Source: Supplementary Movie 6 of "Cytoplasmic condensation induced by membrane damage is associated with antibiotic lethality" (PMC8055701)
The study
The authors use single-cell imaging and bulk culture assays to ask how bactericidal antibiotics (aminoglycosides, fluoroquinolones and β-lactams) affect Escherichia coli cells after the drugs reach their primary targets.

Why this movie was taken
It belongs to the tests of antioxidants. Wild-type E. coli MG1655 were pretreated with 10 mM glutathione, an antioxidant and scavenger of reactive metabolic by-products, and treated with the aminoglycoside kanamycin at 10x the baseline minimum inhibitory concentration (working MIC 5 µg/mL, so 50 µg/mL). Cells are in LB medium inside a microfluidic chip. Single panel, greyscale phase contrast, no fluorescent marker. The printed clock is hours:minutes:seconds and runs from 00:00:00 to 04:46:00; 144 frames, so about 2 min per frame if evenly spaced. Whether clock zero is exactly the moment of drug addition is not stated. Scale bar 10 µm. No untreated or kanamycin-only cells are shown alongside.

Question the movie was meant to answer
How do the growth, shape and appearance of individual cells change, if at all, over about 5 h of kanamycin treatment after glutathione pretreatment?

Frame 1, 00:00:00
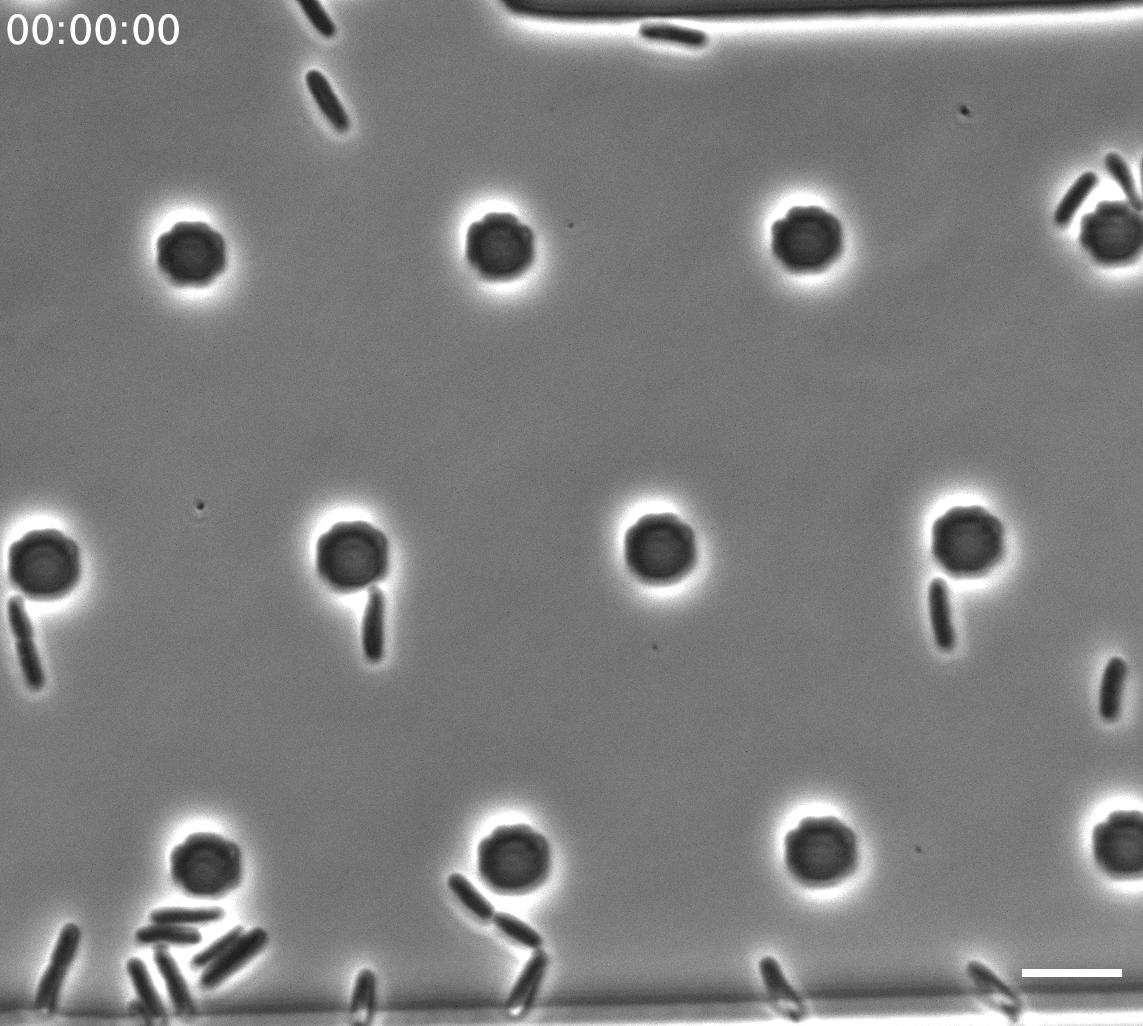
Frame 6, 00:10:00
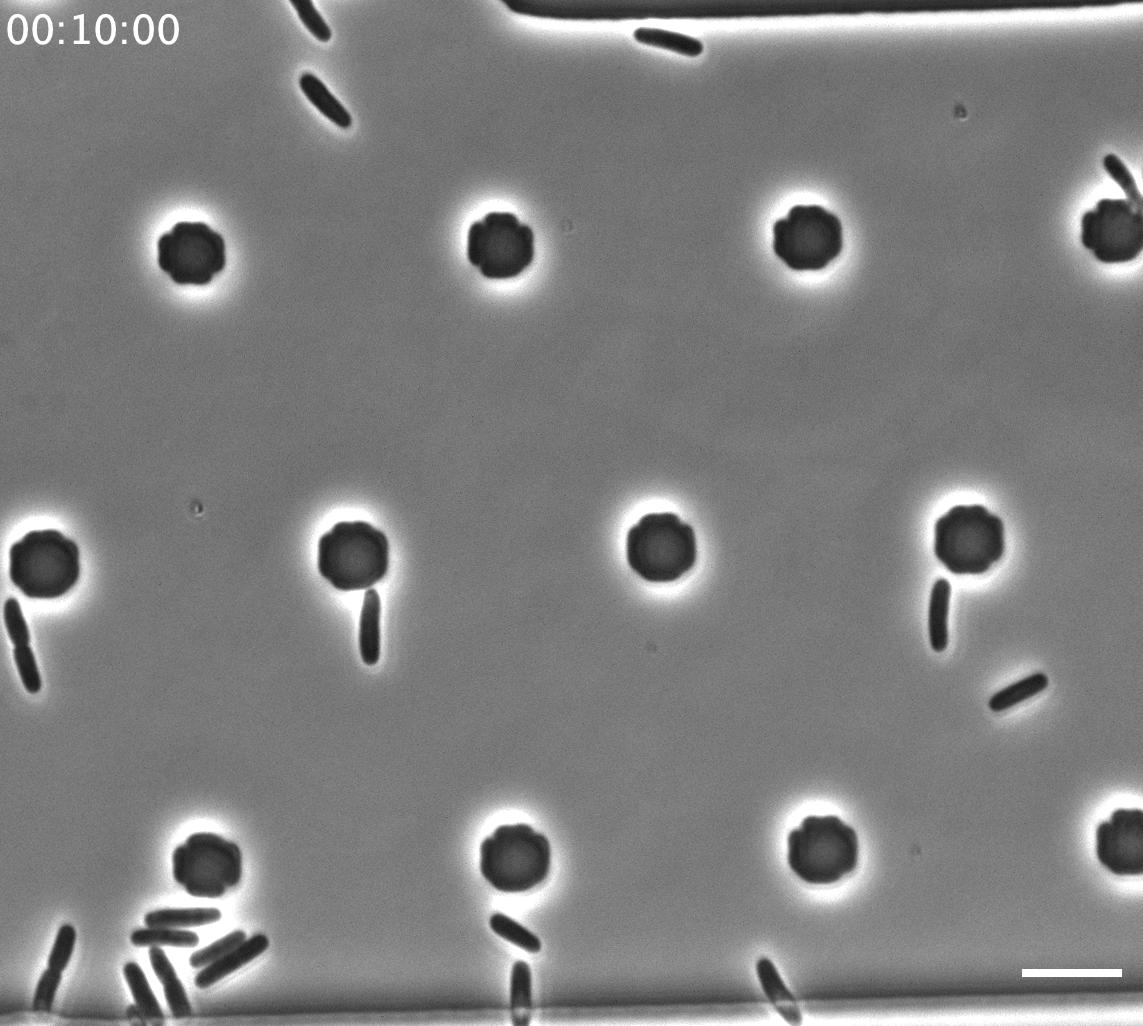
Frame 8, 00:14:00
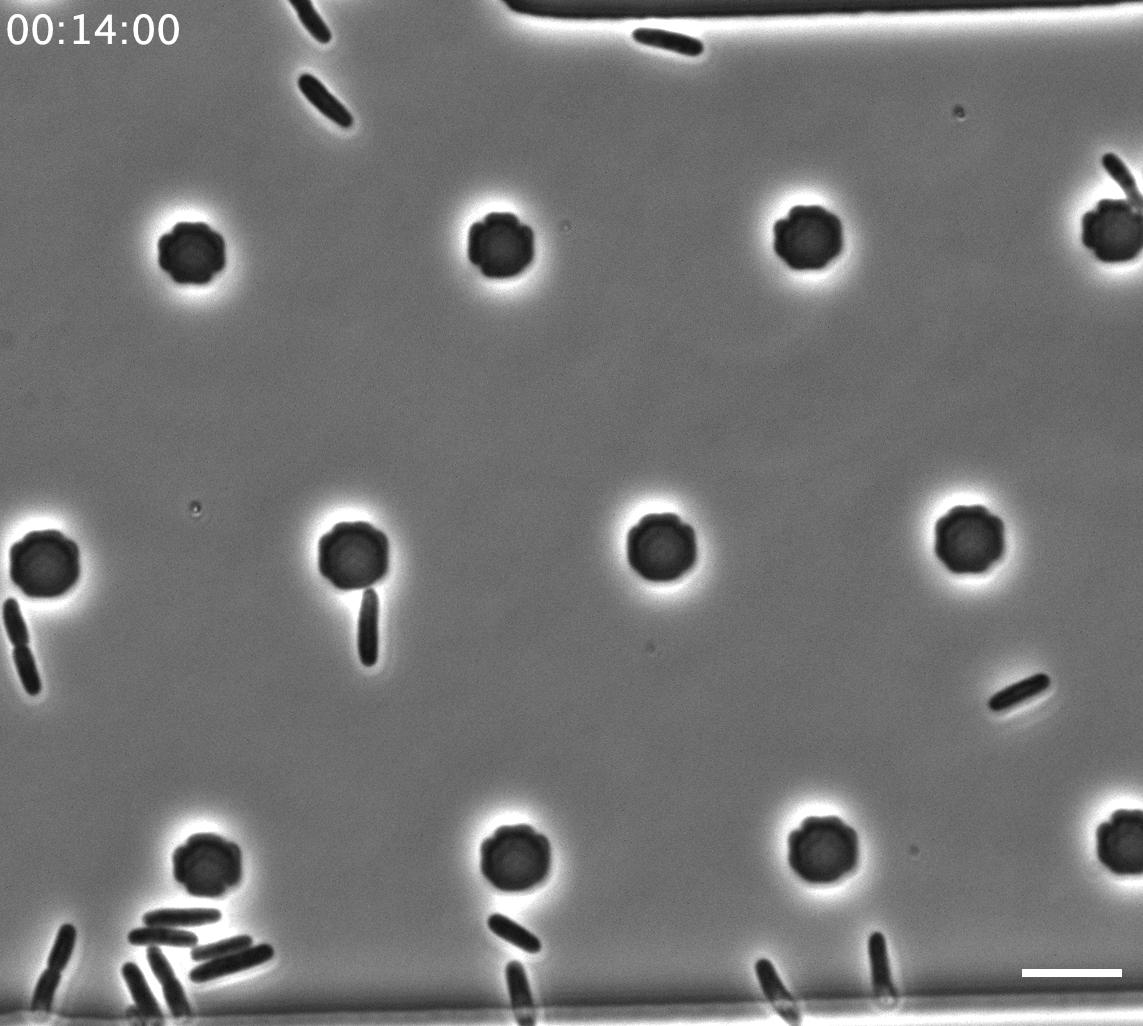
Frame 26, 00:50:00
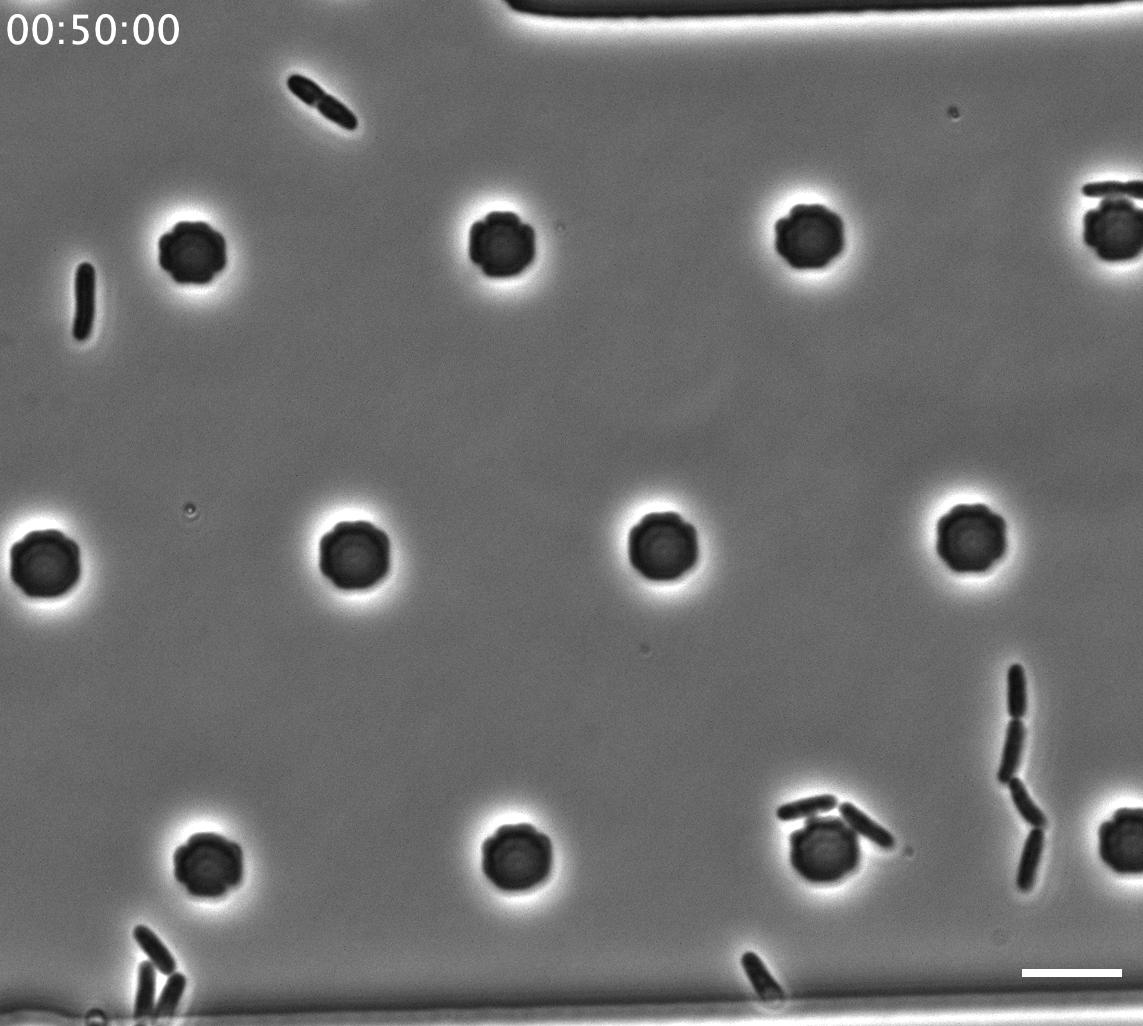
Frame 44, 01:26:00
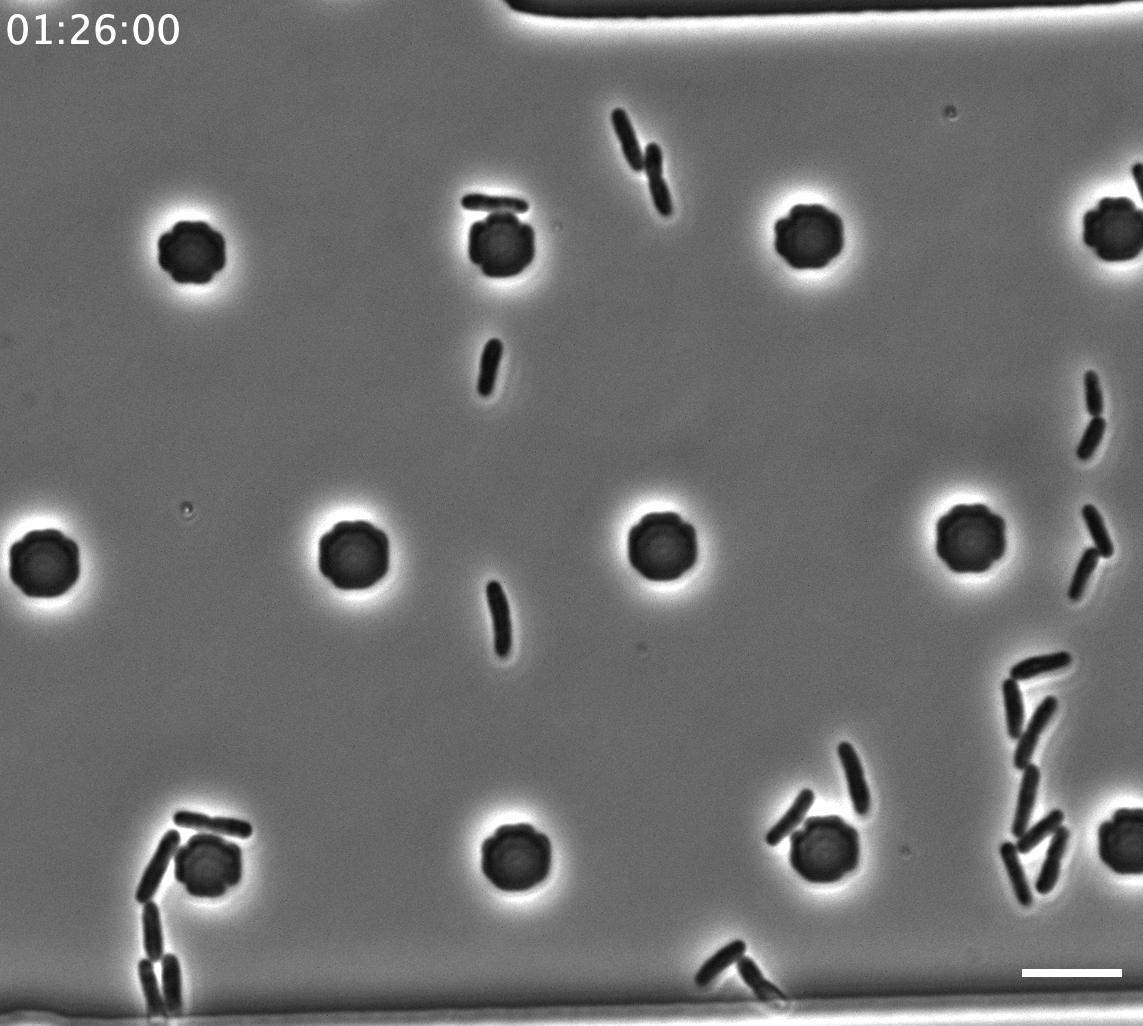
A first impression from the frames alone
Growth accelerates under 10x kanamycin, the reverse of the order expected for drug injury. Seen: the first rods lengthen slowly (doubling about 90-140 min by the notes). Growth then quickens to about 40 min by 00:50 and about 28-37 min through 03:00, with repeated septation and dark cytoplasm. Established: aminoglycoside injury usually builds up as uptake and mistranslation reinforce each other, so growth should fall with time. In the companion kanamycin-alone movie the notes report the opposite order. Inference: if drug is present, the effective intracellular dose stays very low, which points upstream of mistranslation damage (uptake, drug availability or membrane energy) rather than to repair of heavy damage. The early lag could be glutathione or loading stress. Alternatively, fast growth plus weak uptake may hold cells in a stable growing state that dilutes drug. Failed or late drug delivery is not excluded.

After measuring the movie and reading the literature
Glutathione-treated bacteria grow faster later despite kanamycin
In one movie of bacteria given glutathione and then kanamycin, the cells measured after about 45 minutes grew roughly three times faster than the first cells, the opposite of kanamycin alone, but most of the first cells were swept away, so it is not established that the same cells sped up.

What could not be tested comes first. There is no glutathione-only movie, no second movie of this condition, and no measure of drug delivery, pH or uptake. Whether the same lineages sped up is also not established: of two founders followed over successive windows, one quickened by length (73 to 43 minutes, not matched by its area) and one slowed from 128 to 188 minutes and then left.

What is seen is a population difference. Kanamycin normally slows cells until they stop, and the kanamycin-only movie shows it: length rate falls from 0.82 per hour to about zero by 45 minutes. In the glutathione movie, seven founders had first-window doubling times of 50-131 minutes (median 78), while seven cells or groups first measured from frame 17 onward had 27-48 minutes. In time order, isolated cells go from about 100-125 minutes in the first half hour to 42 at 45-60 minutes and 33-37 until 150 minutes, with only two to five windows in each early bin. It is a step, not a continuing rise, and isolated cells tracked after about three hours are slower again (45-50 minutes by area). A focus and exposure change in the first ten frames exaggerates early area growth, so it works against the finding.

Most founders are swept away and many later cells drift in, so turnover may explain much of the step. I withdraw a wall-edge cell used earlier as proof of in-place speeding, because part of it is hidden and it probably divided unseen.

Sustained growth probably reflects weaker drug action. Glutathione raises the kanamycin MIC from 5 to 39-78 micrograms per mL, making this dose only about 1.25 times the adjusted working MIC. The paper's dose-response plot agrees with growth near this dose, but its survival curves show no net gain at this or the adjusted 1x dose. The shift is therefore not a complete account, and under-delivery of drug remains possible.

A slow start might come from loading, medium change or glutathione. The glutathione-ciprofloxacin movie shows a similar rise in length (0.16 to 0.57 per hour) but not clearly in area, so this is weak support. Acidification is plausible, since no neutralisation is stated in the Methods read, but unmeasured.

The paper reports proliferation and the MIC rise. I viewed Fig. 6 and read parts of the Supplement; the peer review file and other figure images remain unchecked. The only paper opened was the source. What is left is a modest growth-rate description, largely ordinary in cause.

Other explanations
1. Turnover: slow founders swept away, healthier cells washed in. For: most founders leave, A slows and never recovers, later groups are fast from their first window (6 of 7 at 27-35 min). Against: founder B by length, and F speeding from 48 to 33 by length (neither supported by area). As main cause about 40%.
2. Drug absent, late or under-delivered: for, growth is faster than Fig. 6a bulk predicts; against, the device saturates in about 5 min by bead test, and Movie 1 cells stop by about 30-45 min, though in another run. About 20%.
3. Kanamycin injury then recovery: slow then fast fits; against, kanamycin-only cells do the reverse. About 12%.
4. Growth dilution/bistability with weak uptake: needs uptake data; only founder A could be a slow branch (1 cell). About 8%.
5. Acidification by glutathione: dissolved in pure water, no neutralisation stated in passages read; acid weakens aminoglycosides (established knowledge). Unmeasured; contributor about 35%.
6. Focus/exposure artefact: real for area in the first 10 frames, but makes early growth look faster, so it does not create the finding.
Percentages overlap because causes can combine.

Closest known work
Only paper opened: PMC8055701 (source). Same: the movie itself, proliferation, MIC rise to 39-78 ug/mL. Left as new: only the measured slow-then-fast growth rates of the cells in view.
Not opened, abstract openings only: PMC5811628 (glutathione with ciprofloxacin in E. coli; antagonism, efflux, acid-shock genes; different drug, no single-cell growth). PMC7406350 (membrane voltage and aminoglycoside killing). PMC9973319 (bioenergetic state and aminoglycoside susceptibility). PMC11654824 (glutathione metabolism and aminoglycoside killing in Edwardsiella tarda).
Six searches were run; none returned this growth pattern. That is a thin search and does not show absence from print.

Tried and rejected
Withdrawn: the wall-edge founder as in-lineage proof (probable hidden division at frames 16-21). Rejected for early frames: area tracks and pooled area ratios, because focus/exposure change inflates area; the pooled metric is also biased by divisions and crowding (Td 502 at 20-30 min). Discarded: small fragments tracked inside dense colonies after frame 100. Kept: half-depth length of isolated cells; the same measurement detects the visible growth arrest in Movie 1. Rejected: treating founders and later colonies as one continuous population.

